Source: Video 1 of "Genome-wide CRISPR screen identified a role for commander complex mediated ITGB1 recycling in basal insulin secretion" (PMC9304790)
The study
The authors use a genome-wide CRISPR screen in MIN6 cells, a mouse insulinoma beta cell line, to look for genes that affect insulin secretion. They then test what one hit, the Commander complex gene Commd3, does in granule docking and release, comparing control and Commd3 knockdown cells.

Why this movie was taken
It belongs to the experiment on release probability of insulin granules. Cells were transfected with IAPP-Emerald, a green fluorescent cargo label for insulin granules, shown here in greyscale. They were kept in 5.6 mM (basal) glucose for 1 h, the buffer was refreshed at the same glucose, and they were imaged live by TIRF microscopy, which shows only fluorescence close to the membrane on the coverslip. Single panel. The methods give 1 frame per second for 10 min, but there is no printed clock and the file's frame timing is uncertain. The scale bar length is not stated. Whether this cell is control or Commd3 knockdown is not stated.

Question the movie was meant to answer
How do individual labelled granules near the membrane behave over time at basal glucose, in position and brightness, and can single release events be recognised?

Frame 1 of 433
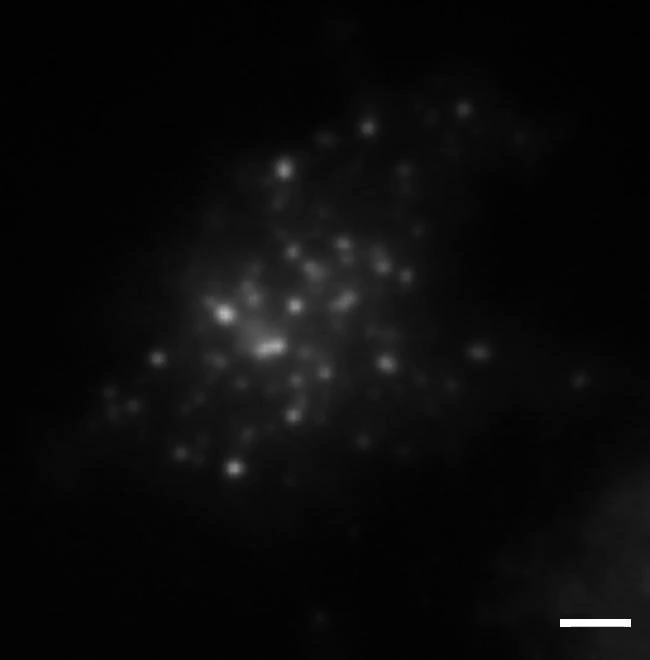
This is the underside of a MIN6 beta cell, where insulin granules are held near the plasma membrane before release. IAPP is packaged with insulin, so each IAPP-Emerald spot reports a granule or a tight cluster within roughly a hundred nanometres or so of the membrane. In beta cells generally, granules arrive along the cytoskeleton, are tethered and docked, and are primed by SNARE proteins and their partners. Glucose metabolism then closes KATP channels, and calcium entry triggers fusion. At 5.6 mM glucose that drive should be weak, so the movie probes how steadily granules stay at the membrane and how often one fuses on its own. Fusion should empty a spot abruptly, perhaps after a brief flash, because Emerald is dimmed in the acidic granule lumen and brightens on neutralisation.

The cell starts with several dozen labelled granules at its base, densest centrally and sparser toward the edges. Their unequal brightness probably reflects both cargo load and distance from the membrane. An elongated bright spot near the centre is probably two or more touching granules, and the haze beside it deeper labelled material. One frame cannot separate docked granules from passing ones, or show release.

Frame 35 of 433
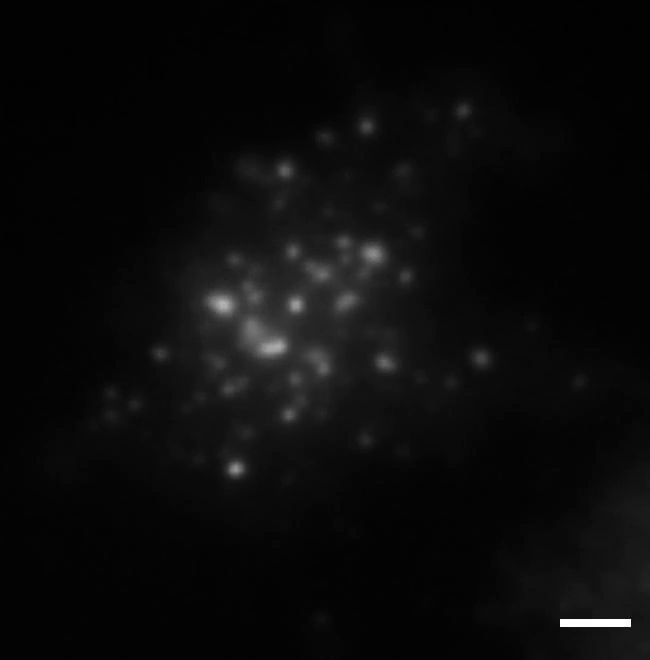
Most granules are being held at the membrane, while a minority exchange with the cytoplasm just above it. Many isolated spots, including the bright one near the lower edge and the round one near the centre, barely move, which fits tethering or docking, though position alone cannot show priming.

The clearest change is in the cluster at the upper right of the granule-rich centre. It brightens, becomes broad and diffuse, then tightens into one bright spot. A fusion flash should end in loss of cargo, so this is more likely a granule shifting among neighbours and settling closer to the membrane. The haze beside the central elongated spot also gains a more distinct body, supporting deeper material moving nearer. Small spots appear elsewhere, probably newly arrived granules.

In the other direction, a peripheral granule at the lower left dims over several sampled frames and is lost. That gradual fade favours withdrawal from the membrane, but slow release is not excluded. No clear fusion event is recognisable.

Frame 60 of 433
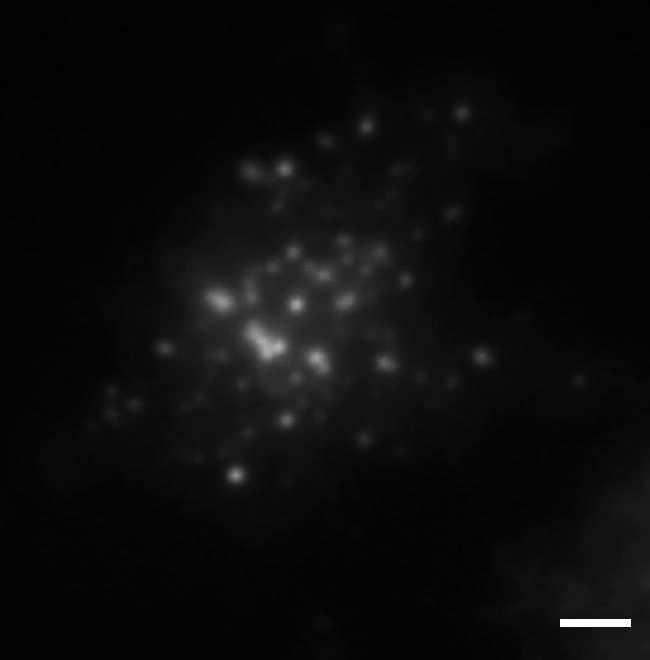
Granules keep exchanging at the membrane, and the central site is gaining material while the upper-right one loses it. The bright granule at the upper right of the granule-rich centre holds steady at first, then dims, spreads into a faint, broad patch and is gone, leaving only small neighbours. Its earlier settling near the membrane was therefore temporary. Dimming with blurring, and no preceding flash, favours withdrawal into the cytoplasm, but slow cargo release after fusion could look similar, and a brief flash could fall between sampled frames.

Beside the central elongated cluster, the hazy body sharpens into a distinct granule and joins it in a bent chain, probably by moving closer to the membrane. The paired granules to its right also brighten, as does a hazy one near the upper edge. The large spot left of centre drops in brightness but persists, perhaps losing one granule of a group. Most other granules stay put, so tethering still dominates, with no unambiguous fusion.

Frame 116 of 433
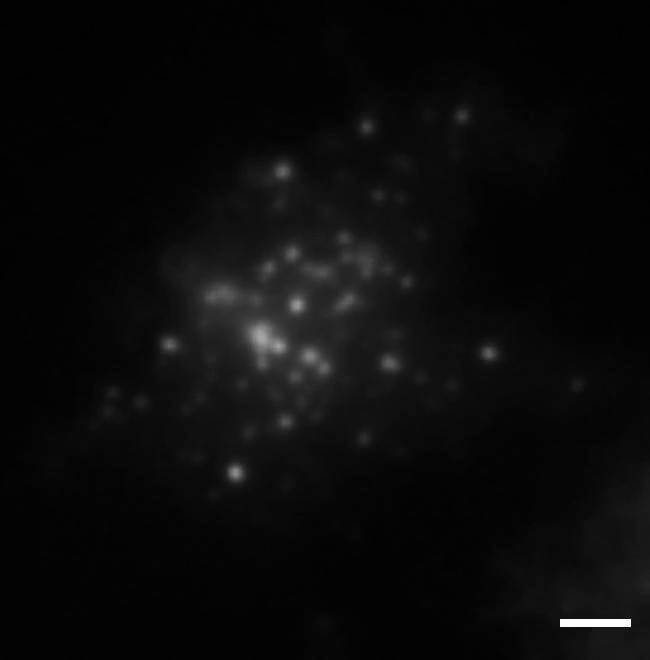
The crowded centre keeps rearranging while isolated granules remain tethered. The large spot left of centre brightens, collapses into a dim, broad band, returns bright at the same place, then dims and blurs again. Complete cargo release should not reverse, so this favours labelled granules moving in and out of the near-membrane zone, or one replacing another there. Repeated partial release is less likely but cannot be excluded. It also weakens my earlier guess that this site had simply lost a granule.

The central chain loosens: its upper part blurs, then regains a bright body with smaller granules beside it. The pair to its right separates into two distinct spots, supporting touching granules rather than one large one. At the upper right of the centre, a diffuse patch gathers, probably granules near the membrane but not firmly held. Near the upper edge, one hazy granule gradually fades while its sharper neighbour stays, suggesting unequal tethering. No clear fusion is recognisable.

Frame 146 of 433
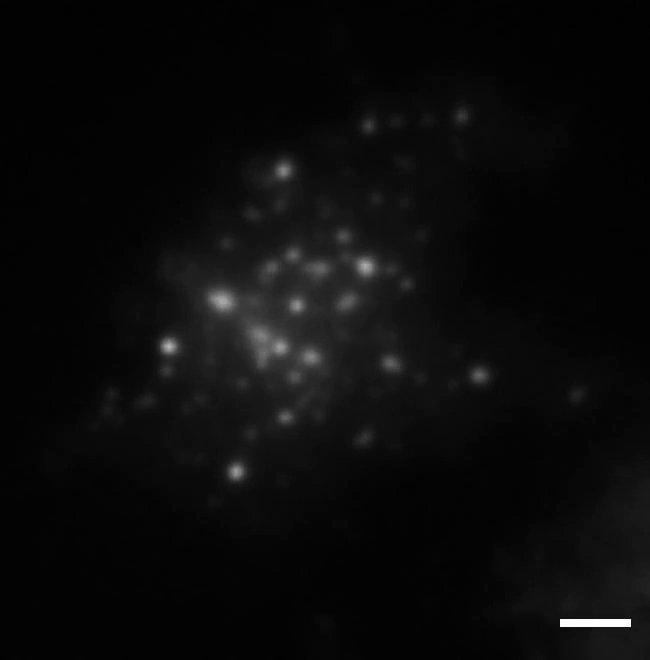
The base of the cell shows recapture at the membrane, lateral travel, and its first plausible single release. In the pair right of the central chain, the lower granule holds its place, then vanishes between neighbouring images while its partner stays. Such abrupt loss without drift fits fusion and cargo discharge, but no flash or spreading cargo is seen, so rapid undocking remains possible.

At the left margin of the granule-rich region, a previously dim granule nearly doubles in brightness while holding its position, which fits a granule drawn close and firmly tethered. At the upper right of the centre, the diffuse patch condenses into a bright spot that persists, probably for the same reason. The site left of centre recovers, again arguing against its cargo having been discharged, while the upper body of the central chain dims. A granule toward the right edge brightens, glides away from its site and then pauses, probably carried along the cytoskeleton; its outer neighbour shifts only later, so the whole cell is not simply sliding. Most isolated granules stay put.

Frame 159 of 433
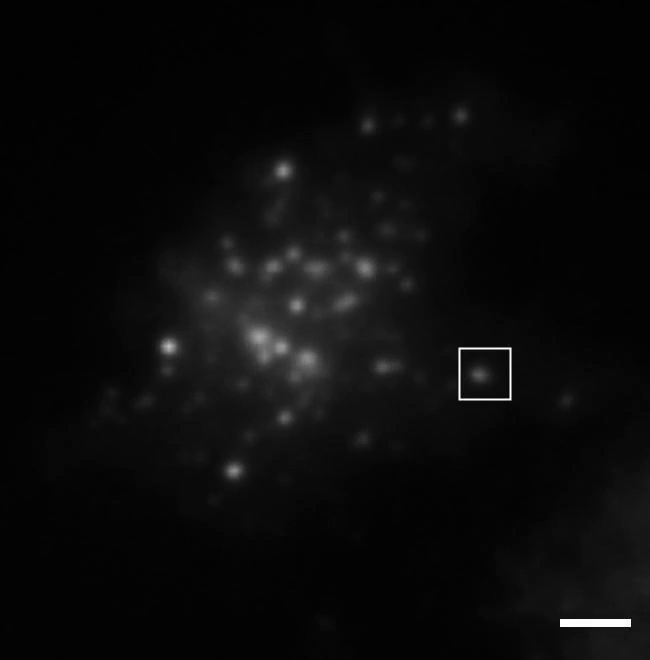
The cell abruptly breaks up one of its near-membrane granule groups while keeping most other granules tethered. Between two successive recorded images, the bright site left of centre loses about half of its peak signal and becomes a broad, dim patch. The patch resolves into a faint spot near the original place and a second one that moves step by step toward the upper granules, brightening as it goes. Splitting and travel fit two or more granules coming apart, one probably moved along the cytoskeleton. Net signal is also lost, however, so sinking from the membrane or release by one member remains possible.

Below the bright granule near the upper edge, a spot is sharp in a single image and then smears into a streak. A faint, broad patch appears inward of the right-edge granule for one image only. Both suggest brief, mobile visits rather than stable docking, although a short fusion flash could look similar. The granule to the right of the centre stretches into two unequal parts.

The granule the authors have now boxed stays in place, slightly dimmer than before. Its cargo is still visible, so release there has not been shown.

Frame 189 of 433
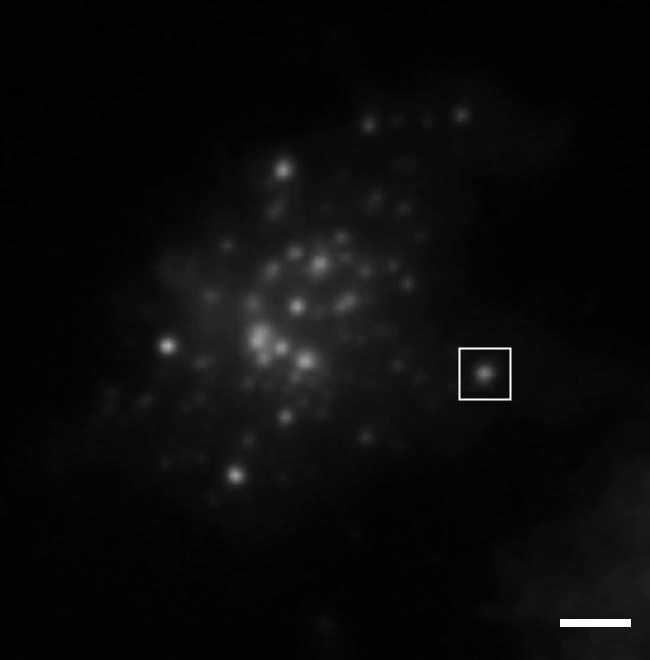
Directed traffic now reaches the boxed granule, so this site is being loaded rather than emptied. A faint granule from the cell's far edge travels inward until it can no longer be told apart from the boxed spot, which then shifts slightly and brightens by roughly a fifth. The newcomer has probably come up against it or replaced it; two granules this close cannot be resolved. A rise towards the membrane or partial neutralisation of the lumen could also brighten the spot, but its cargo remains.

Elsewhere, contact with the membrane is brief. The granule that split from the site left of centre flares for one recorded image to nearly twice its brightness, drops back at once, then fades while drifting outward. A fusion pore that opens, neutralises the lumen and closes could do this; so could a brief approach to the membrane, which the continued movement favours. The unequal pair right of centre separates: the brighter granule glides inward, dims and disappears, leaving a faint partner. Another granule appears bright near the upper right, drifts outward and fades. The bright upper-right granule dims in place while a neighbouring patch condenses, and most others stay tethered.

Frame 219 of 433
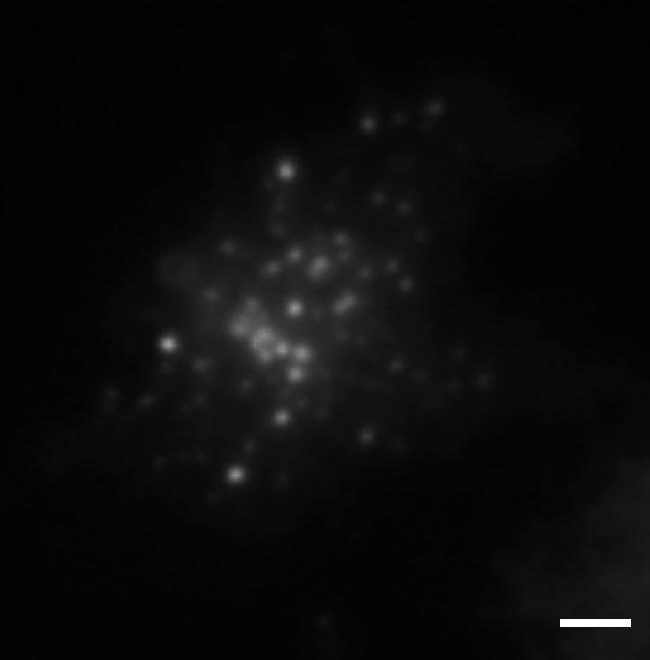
The boxed site now loses its cargo label, making it the best release candidate so far. The granule holds its position and brightness, falls to about half in one recorded image, and is gone in the next. Loss in place after long residence favours fusion with cargo discharge. No flash precedes it and no spreading cargo surrounds it; GFP-labelled granules can fuse without a visible flash when pore opening and release coincide (PMC4474633), so this does not exclude fusion, but rapid sinking from the membrane remains possible. A dim neighbour already touching the spot before the loss is left behind and then wanders near the emptied site, so it is not residual cargo.

Beside the central chain, a granule brightens, then resolves into a bright lower spot and a dimmer upper one, suggesting touching granules coming apart. Left of the chain, a diffuse patch gathers and becomes granular as deeper material approaches, while the chain's upper body dims. The outer granule at the upper edge vanishes abruptly, but a dim spot is already present just inward of it in the next image and later brightens, which favours relocation over release. Most others stay tethered.

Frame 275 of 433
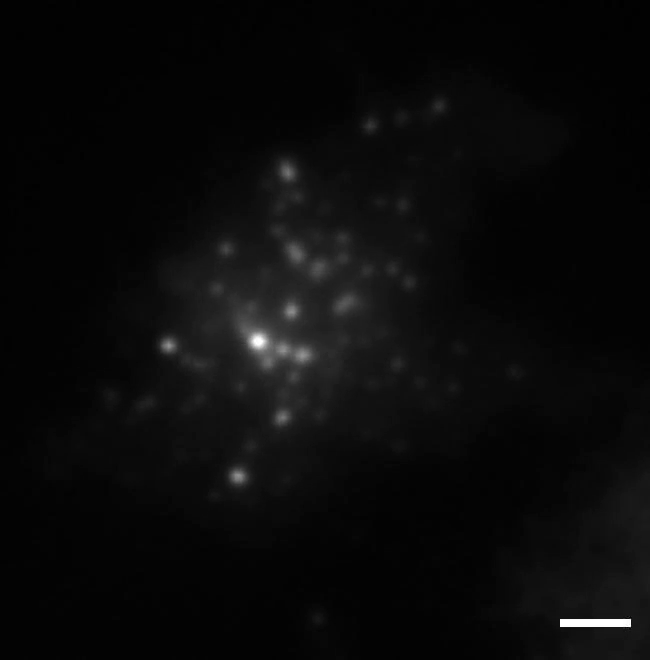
The cell suddenly brightens one point in its granule-rich centre and loses two granules elsewhere. At the head of the central chain, the upper body becomes the brightest spot yet within a single recorded image and stays so. The diffuse patch to its left narrows toward it, leaving a faint tail. The group gains signal overall, so existing granules sliding together sideways is not enough; one has probably moved closer to the membrane, or its lumen has been neutralised, as when a fusion pore opens but cargo is retained. Persistence argues against ordinary full release. The spot now reaches the top of the display range, so further rises there would be hidden.

Two other sites are better release candidates. An isolated granule at the lower right holds its position and brightness, then is lost between neighbouring images, leaving only a faint trace. The lower granule right of the chain brightens over several images before losing most of its signal just as quickly. Both fit fusion, yet no spreading cargo is caught, so rapid undocking remains possible. Above the centre, granules bunch into an elongated group, while most peripheral ones stay tethered.

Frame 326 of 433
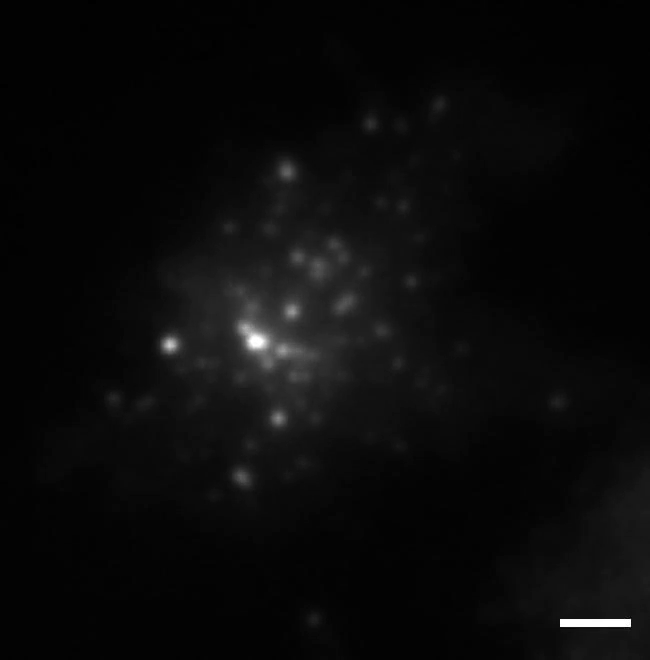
The cell keeps building its central granule group while sending at least one granule outward. The bright upper body of the central chain stays bright throughout, broadens, then shows a second body on the side where its faint tail lay. Such lasting signal rules against full cargo release and favours accumulation, probably with deeper material reaching the membrane; a neutralised lumen that keeps its cargo is not excluded. The two granules to its right close up into one elongated body, which then dims into a streak; this looks more like movement or withdrawal than release.

The dim granule that had moved away from the emptied boxed site ends a long pause and travels on toward the far right edge, then halts again and remains visible. Such stop-and-go travel is probably cytoskeletal, as most neighbours hold their places. The granule near the lower edge, long well tethered, gains a brief neighbour, then dims and becomes elongated. Its hold may be loosening, although partial cargo loss is possible. The elongated group above the centre separates into distinct spots, so that bunching was temporary. No clear fusion is recognisable, and many isolated granules stay tethered.

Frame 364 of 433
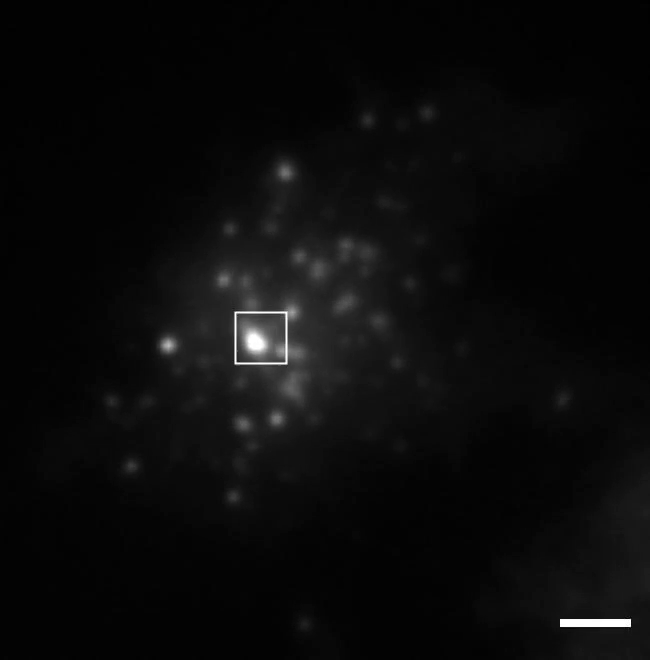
The cell compacts its brightest central group while loosening and redeploying granules around it. The two bodies at the top of the central chain merge into one intense, elongated spot, which becomes more compact and is the site the authors now box. Granules have probably been packed together closer to the membrane; neutralisation of a fusing lumen could also raise the Emerald signal, but the brightness lasts through every image and no cargo loss is visible yet.

The long-tethered granule near the lower edge leaves its place. It stretches and shifts inward, a fainter spot separates on its outer side, and between the next images the inner granule jumps well inward and settles beside another resident. The outer spot brightens and stays. Two granules have probably parted, with the inner one carried along the cytoskeleton, which makes partial cargo loss a less likely reading of the earlier dimming.

New spots appear above left of the centre and at the lower left and persist, fitting fresh capture. Below the chain's right arm, a hazy patch gathers, probably deeper granules approaching. Many other granules stay tethered.

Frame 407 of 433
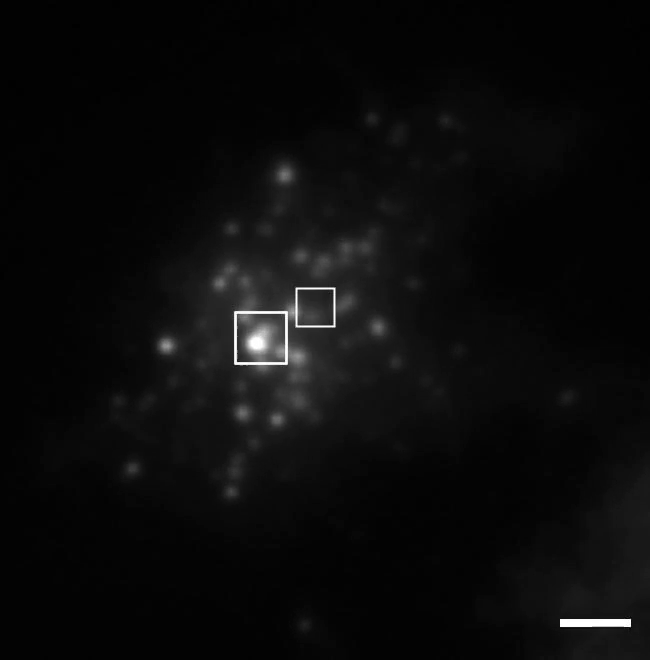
The cell is loosening its central granule group, while a dim new patch appears beside it. The boxed group stays intense and elongated for most of the interval, then its upper body fades, leaving a compact bright granule with a diffuse arm stretching toward the upper right. Retained signal and sideways spread favour granules coming apart or one sinking from the membrane; fusion of one with spreading cargo is possible, but a spread that lingers over successive images is slower than expected.

At the newly boxed site, a faint, broad patch has just appeared next to the long-resident granule above and right of the group. That resident has not visibly left: the new outline covers part of it. The patch is therefore probably a separate, weakly labelled granule approaching the membrane rather than material released by its neighbour.

The hazy patch below the chain's right arm tightens briefly, then breaks into a string of small granules. A second granule appears beside one above left of the centre, and small spots line up inward of the lower-edge granule, probably cytoskeletal arrivals. Most isolated granules stay tethered.

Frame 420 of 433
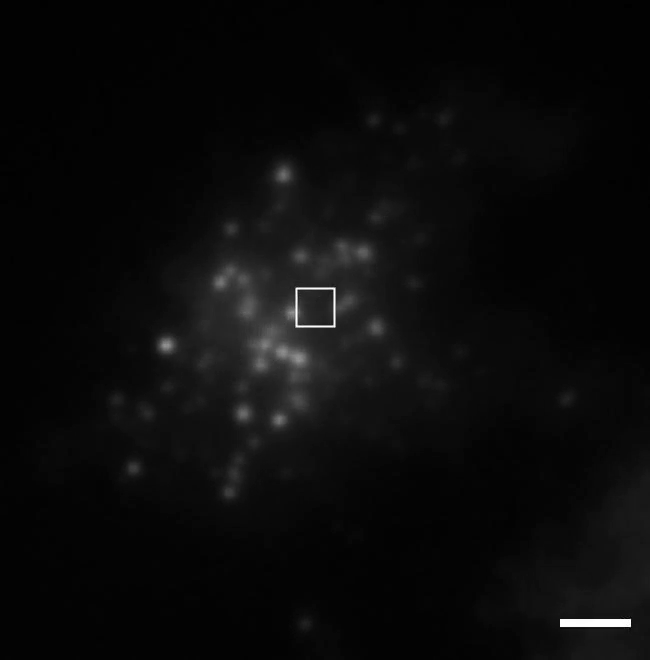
The cell abruptly loses the dominant labelled granule of its central group, now the strongest release candidate in the movie. The compact granule is present in one recorded image and absent in the next, leaving only the diffuse arm, which is lost one image later to reveal several dim granules, while neighbours keep their signal. This fits fusion and cargo discharge, exposing granules that its glare had hidden, and perhaps a second granule following. Its long brightness may have meant a heavy load, several granules packed together, or a neutralised lumen that retained cargo. No cargo is seen spreading outward as it goes, and a final flash could not have been seen because the spot already filled the display range. Rapid withdrawal remains possible.

At the second boxed site, the weak patch tightens into a small spot and is lost from one image to the next. It has been visible only briefly, so it is either a newcomer that fused soon after arrival or a short visit without fusion. The resident beside it stays in place. One granule of the upper group fades, while a hazy one left of the centre becomes more distinct, probably nearing the membrane. Most isolated granules stay tethered, so the losses are local.

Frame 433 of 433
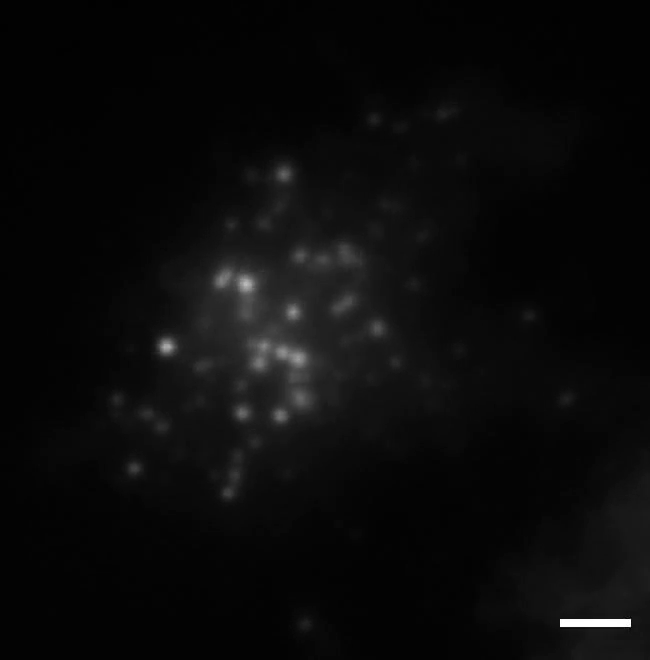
The central group shows no sign of regaining its dominant granule, while a new bright one forms above left of it. The emptied site stays dim and its haze thins, which modestly strengthens release over a brief dip from the membrane, though the movie ends too soon to exclude withdrawal.

Above left, a dim granule brightens into a sideways-stretched body, then tightens into one compact spot. Material has probably moved in and settled near the membrane; lumen neutralisation at the start of fusion is possible, but no cargo loss follows before the end. In the group above the centre, the outer granule dims and is lost while a neighbour sharpens, so relocation competes with release. Faint spots appear near the upper edge, lower left and far right, probably arrivals.

Over the whole movie at basal glucose, most granules stay tethered, a mobile minority exchanges, and abrupt losses are few. These are release candidates, not proven fusions, because no flash with spreading cargo was clearly caught.

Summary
MIN6 cells hold insulin granules at the plasma membrane, exchange some with the cytoplasm and probably fuse a few. IAPP-Emerald reports cargo close enough to the membrane to be excited. Times are file frame numbers. The 433 frames hold only about 102 different images, each repeated about four times, so the movie covers about 1.7 min if images were 1 s apart, or about 6 s per image if they span the full 10 min.

The cell begins with several dozen granules, densest centrally, and keeps a similar number throughout. Many barely move, fitting tethering or docking; one at the left margin is captured from about 103 to 155 and stays to the end. A mobile minority appears, travels or fades. One site left of centre fades, recovers, then breaks up abruptly at 150.

A boxed granule brightens as another reaches it (by 189), then loses its signal in place over two image steps (202–210). The central group jumps in brightness at 253, is compact and very bright at 364, and loses its dominant granule between the images at 412 and 416. That granule has not returned by 433, while another bright one has formed above left. Release is probably rare at basal glucose, with tethering and exchange dominating.

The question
The movie answers the question partly. Position and brightness can be followed clearly: frames 1, 116, 219, 364 and 433 show lasting residents beside granules that arrive, cluster, separate or leave. Brightness alone is ambiguous, since depth, overlap, cargo load and lumen pH all change it, and the central spot exceeds the display range from 253 to 412.

Single release events can be nominated but not confirmed. The best candidates are the boxed granule lost by 210 and the central one lost by 416. A weak third boxed spot appears at 407 and is gone by 420. Unboxed abrupt losses occur right of the central chain by 133 and 262, and at the lower right by 249. The authors' outlines disappear within one or two images of each boxed loss, suggesting that they count these as release. Some spots brighten for a single image (150, 163), but none shows a flash followed by spreading cargo. GFP-labelled granules can also fuse without a visible flash (PMC4474633), so its absence neither proves nor excludes fusion, and rapid undocking remains possible. One cell of unstated condition cannot show what Commd3 does.

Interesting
1. The central spot brightens within one image at 253, lasts through many images, and then is lost within one image (416). It could be a granule drawn to the membrane and later released, or a fused granule whose neutral lumen kept its cargo. Confidence is low, because granules overlap and the signal is clipped. Imaging IAPP-Emerald with a pH-insensitive cargo label, and testing whether a brief acid pulse outside the cell dims the spot, would separate these.

2. A travelling granule reaches the boxed site shortly before that site loses its signal (180–210), and a dim granule left there then travels back toward the far edge (219–326). The newcomer may have fused, displaced the resident, or visited by coincidence and left. Confidence is high for the travel but low for any link to release. Photoactivating single granules and relating time since arrival to fusion, marked by VAMP2-pHluorin, would test it.

3. The lower-edge resident splits and its inner part jumps inward by 339; from about 382 a line of small spots lies along that region. Granules may share a cytoskeletal track. I am fairly confident of the alignment but not its cause. Imaging granules with labelled microtubules and actin, then adding nocodazole or latrunculin separately, would test it.

